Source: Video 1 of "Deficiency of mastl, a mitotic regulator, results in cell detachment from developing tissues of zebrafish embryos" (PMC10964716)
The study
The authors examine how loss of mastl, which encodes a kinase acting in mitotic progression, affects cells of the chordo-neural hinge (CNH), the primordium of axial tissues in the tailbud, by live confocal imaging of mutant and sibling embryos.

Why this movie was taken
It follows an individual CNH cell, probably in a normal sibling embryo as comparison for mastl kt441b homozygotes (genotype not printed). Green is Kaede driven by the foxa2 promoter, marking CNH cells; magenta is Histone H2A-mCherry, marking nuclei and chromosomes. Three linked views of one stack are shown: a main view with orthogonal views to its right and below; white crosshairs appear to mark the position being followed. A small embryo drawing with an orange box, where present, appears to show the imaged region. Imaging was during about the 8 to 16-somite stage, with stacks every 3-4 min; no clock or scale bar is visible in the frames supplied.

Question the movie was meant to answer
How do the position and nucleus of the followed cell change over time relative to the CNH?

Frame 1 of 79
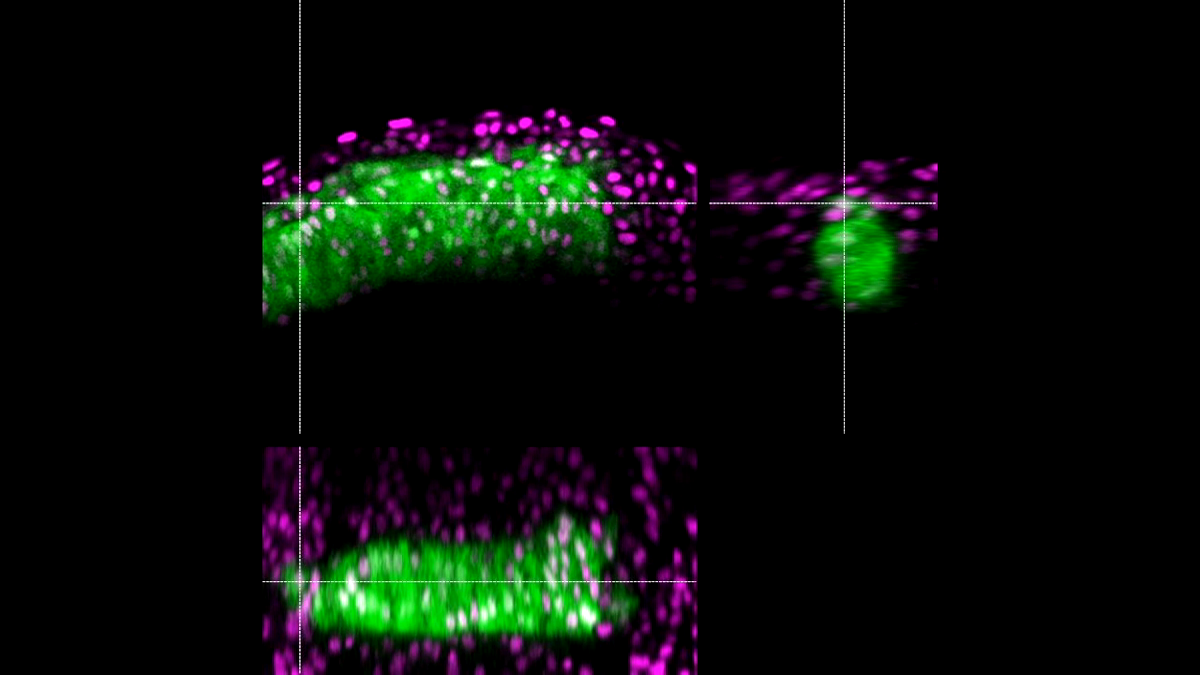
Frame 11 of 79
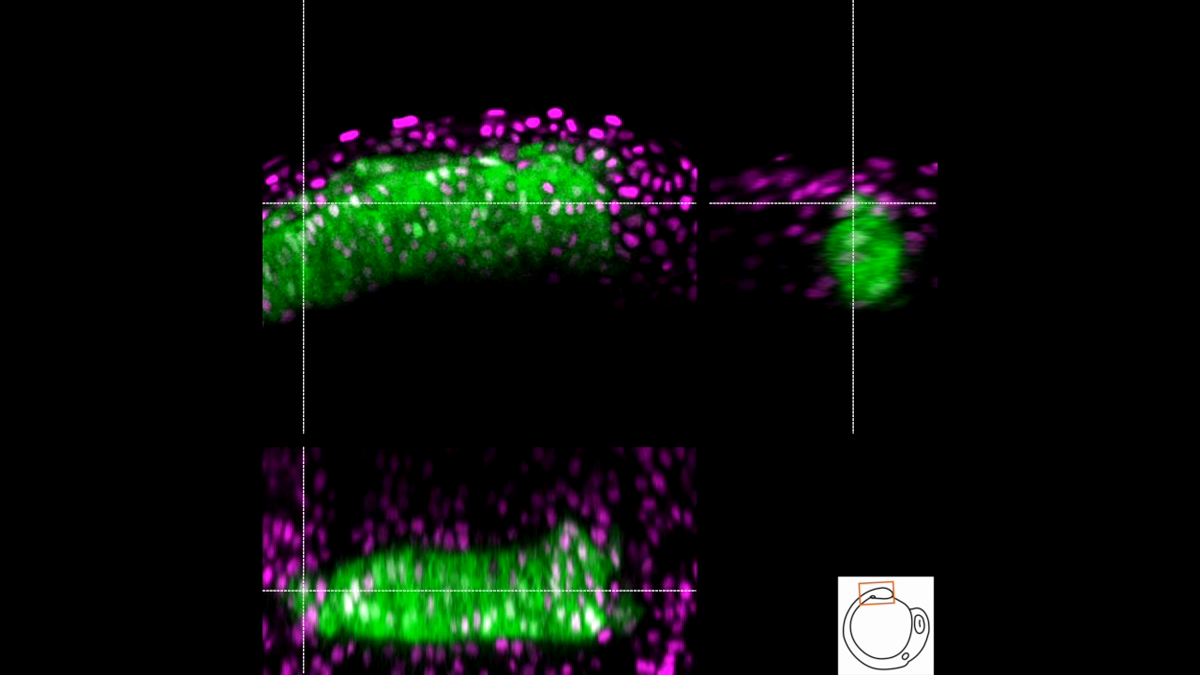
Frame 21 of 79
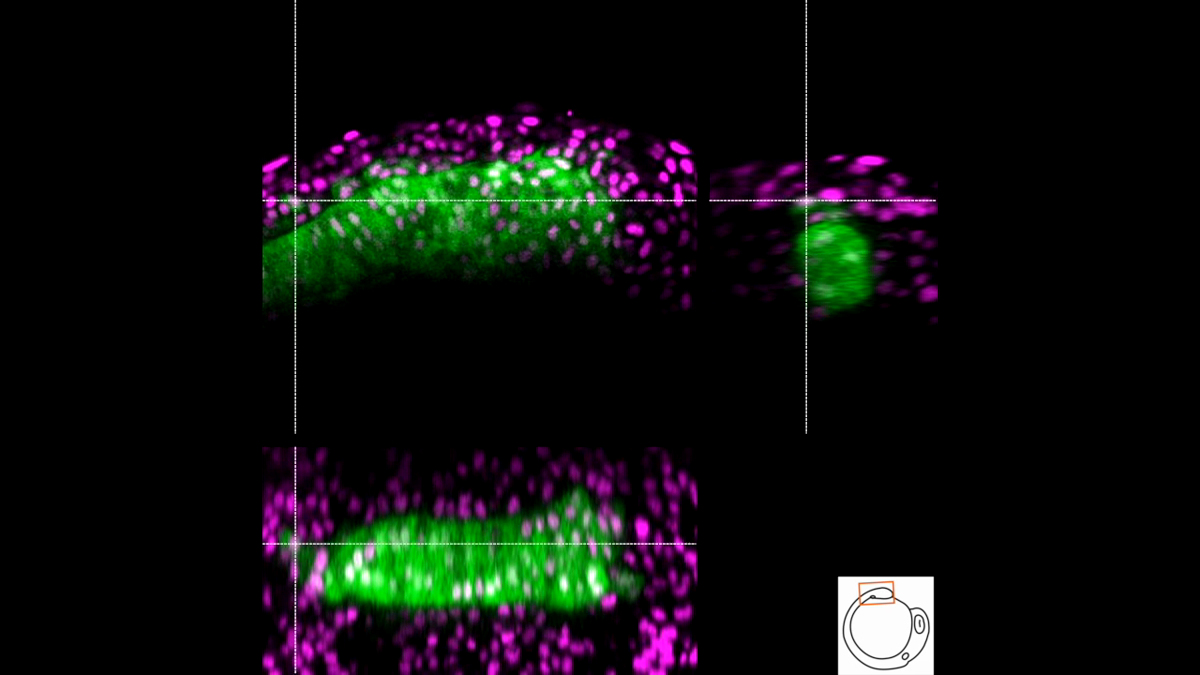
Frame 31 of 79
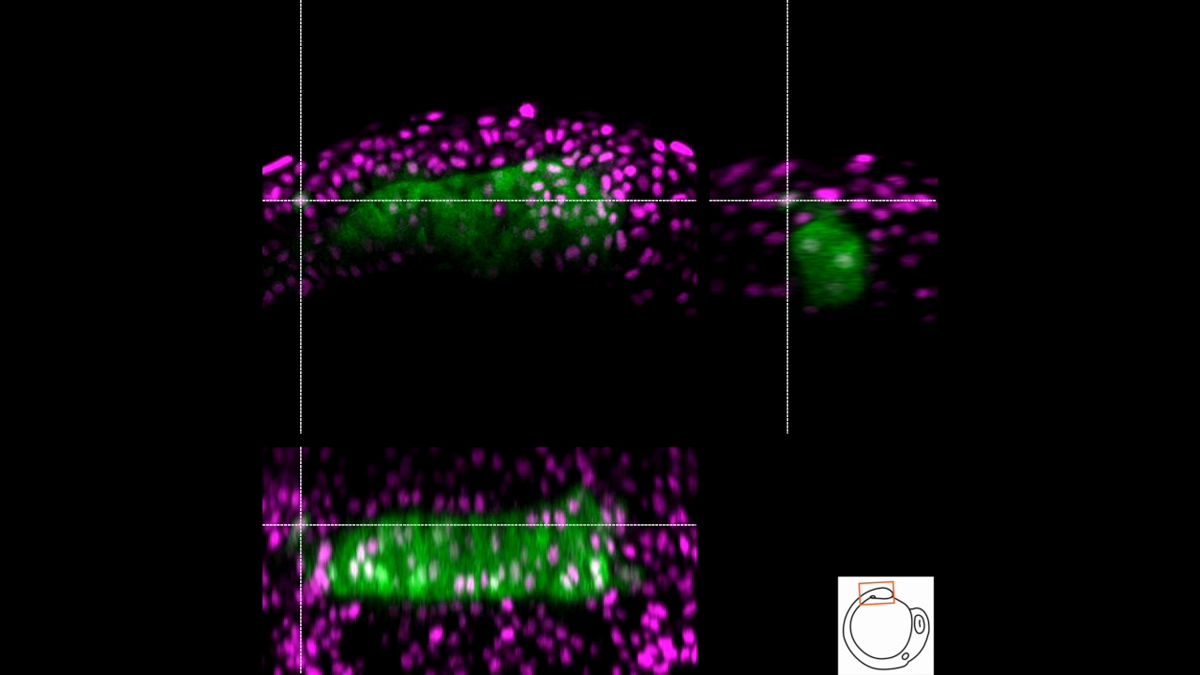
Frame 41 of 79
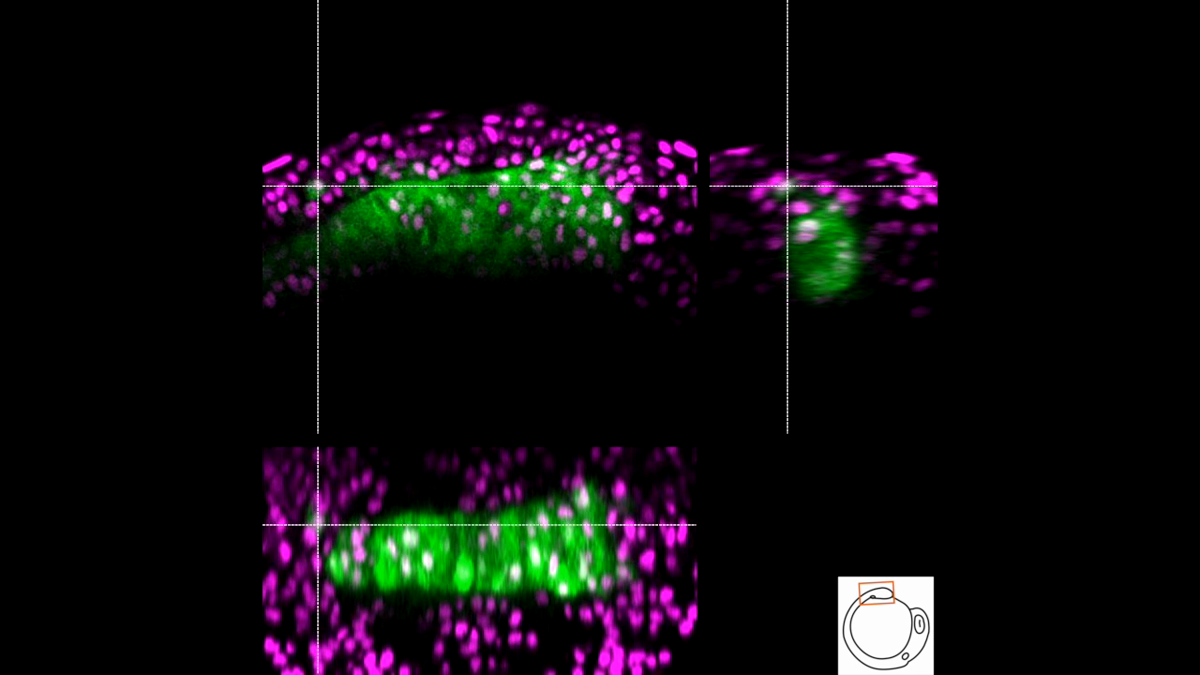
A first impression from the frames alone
A foxa2-Kaede cell leaves the midline cap, moves out among Kaede-negative cells, and then breaks into lobes. Seen: the marked cell starts above the rod and passes over its flank by frame 21. It lies beyond the flank by 31-61 and is lobed with almost no H2A-mCherry by 71. The isolated position comes before the lobed shape, so the cell may be shed from the floor plate or misplaced first and die afterwards. Established knowledge: epithelia can expel cells before or during death. Inference: expulsion precedes breakdown. Loss of midline adhesion, failed commitment to a midline fate, or a cell already committed to dying could all give this order. If the embryo is a sibling, this would be a normal background loss against which the mutant should be scored.

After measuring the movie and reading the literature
Lone midline cell detaches, then breaks up
In a normal zebrafish embryo one cell leaves the tail midline tissue and appears to break up about 11 to 14 minutes later, which is the event the authors made this movie to show and already report as a single rare loss.

What cannot be tested comes first. There is one cell, no death reporter, no membrane marker and no raw stack. The histone loss that suggested death is weak evidence alone: the cell falls to half its previous signal in the last stack, but so do 13 of 35 neighbouring nuclei, because the displayed plane shifts. Death here rests on shape and on the authors' own statement.

What is seen is simple. The file's 79 frames are eight stacks, each held for about ten frames. By eye they match Fig. 5B from -5.5 to 14 min. The followed cell begins in contact with the Kaede tissue, at its upper edge and already 24 px from the rod's centre, so "midline cap" overstates its position. It is separate by the third stack and lies 32-52 px out afterwards, not steadily increasing. A separate round Kaede body appears in stack six, the nucleus is pale and split-looking in stack seven, and Kaede is lobed in stack eight. No mitotic figure is visible in the eight stacks; a normal sibling metaphase and anaphase is easy to recognise in Video 6.

Visible separation therefore precedes visible breakdown by about 8-11 min in this one cell. The cause is untested. Apoptosis often begins before a cell changes shape (established knowledge), so the cell may have been expelled because it was dying, or may have died because it lost contact. The first reader listed these options; the inference that expulsion precedes dying is not established.

The source paper already reports it. In five sibling embryos one detached cell was found, it died soon after detachment, and its chromosomes were not condensed; Fig. 5B and Supplementary Material S1 are cited for it. The sibling-to-mutant background count the first reader wanted is there too: 5 outside cells in 11 siblings against 47 in 3 mutants by the text, though the Fig. 4C bars read nearer 52 for mutants. Supplementary Fig. S3 lists deaths among detached mutant cells.

The other five movies do not repeat it, but each follows a different event. In Videos 4 and 5 the followed nucleus stays bright (0 of 62, 0 of 59 stacks dim); in Videos 2 and 3 it is sometimes dim (5 of 92, 29 of 93), which again warns against reading histone signal alone. Video 6 matches the normal sibling division of Fig. 5E.

The nearest other paper opened, PMC6797755, shows sporadic apoptosis of single cells in earlier normal embryos. Nothing new is left beyond a small open question: does death signalling start before the cell lets go?

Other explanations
1. Intact branched or moving cell, nucleus out of the plane: about 10%. For: the H2A fall is matched by 13 of 35 neighbours and the right view keeps 20% of pixels above 80. Against: lobed Kaede and a pale split nucleus one stack earlier; the authors call it dead.
2. Crosshair switches cells: about 5%. For: the plane changes between stacks 2 and 3. Against: the cell is the only Kaede-positive one at that spot from stack 4, and Fig. 5B arrows the same cell.
3. Aberrant mitosis as in the mutants: about 3%. Against: no metaphase plate or paired chromatin in 8 stacks; a real sibling metaphase and anaphase is plainly visible in Video 6, so one would be recognised if sampled.
4. Bleaching or display scaling: about 2%. Against: median neighbouring nuclear peak is 155 in stack 8. This excludes overall dimming, not plane change.
5. Phagocyte carrying Kaede debris: about 3%; not tested. Against: the cell is continuous with the Kaede tissue in stacks 1-2.

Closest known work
PMC10964716 (source; opened): same cell, order and conclusion. Left over: only whether death signalling began before detachment, which neither the paper nor the movie tests.
PMC6797755 (opened): variably placed caspase-3/TUNEL-positive single cells in normal 8-10 hpf zebrafish. Same: sporadic background death. Differs: earlier stage, reporters used; passages read do not track exit from the hinge.
PMC9197390, PMC4170636 (abstracts only, not opened): cell death in zebrafish epidermis mutants and fas/fasl in notochord formation; not tracked hinge cells.

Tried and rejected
H2A loss as proof of death: rejected as sole evidence after the neighbour test (13 of 35 fall as far). First crosshair detector in Videos 2-6 was mislocated in places; repeated with a better one, which also gave dim nuclei in Videos 2 and 3. After the cells separate in Video 6 the crosshair lies between or beside them, so its near-zero values mean nothing. My earlier assumption that all five other movies were mutant is withdrawn: Video 6 matches sibling Fig. 5E, although the text cites S2-S6 with the mutants. Main-view distances kept only as rough. Literature searches covered titles and abstracts only.

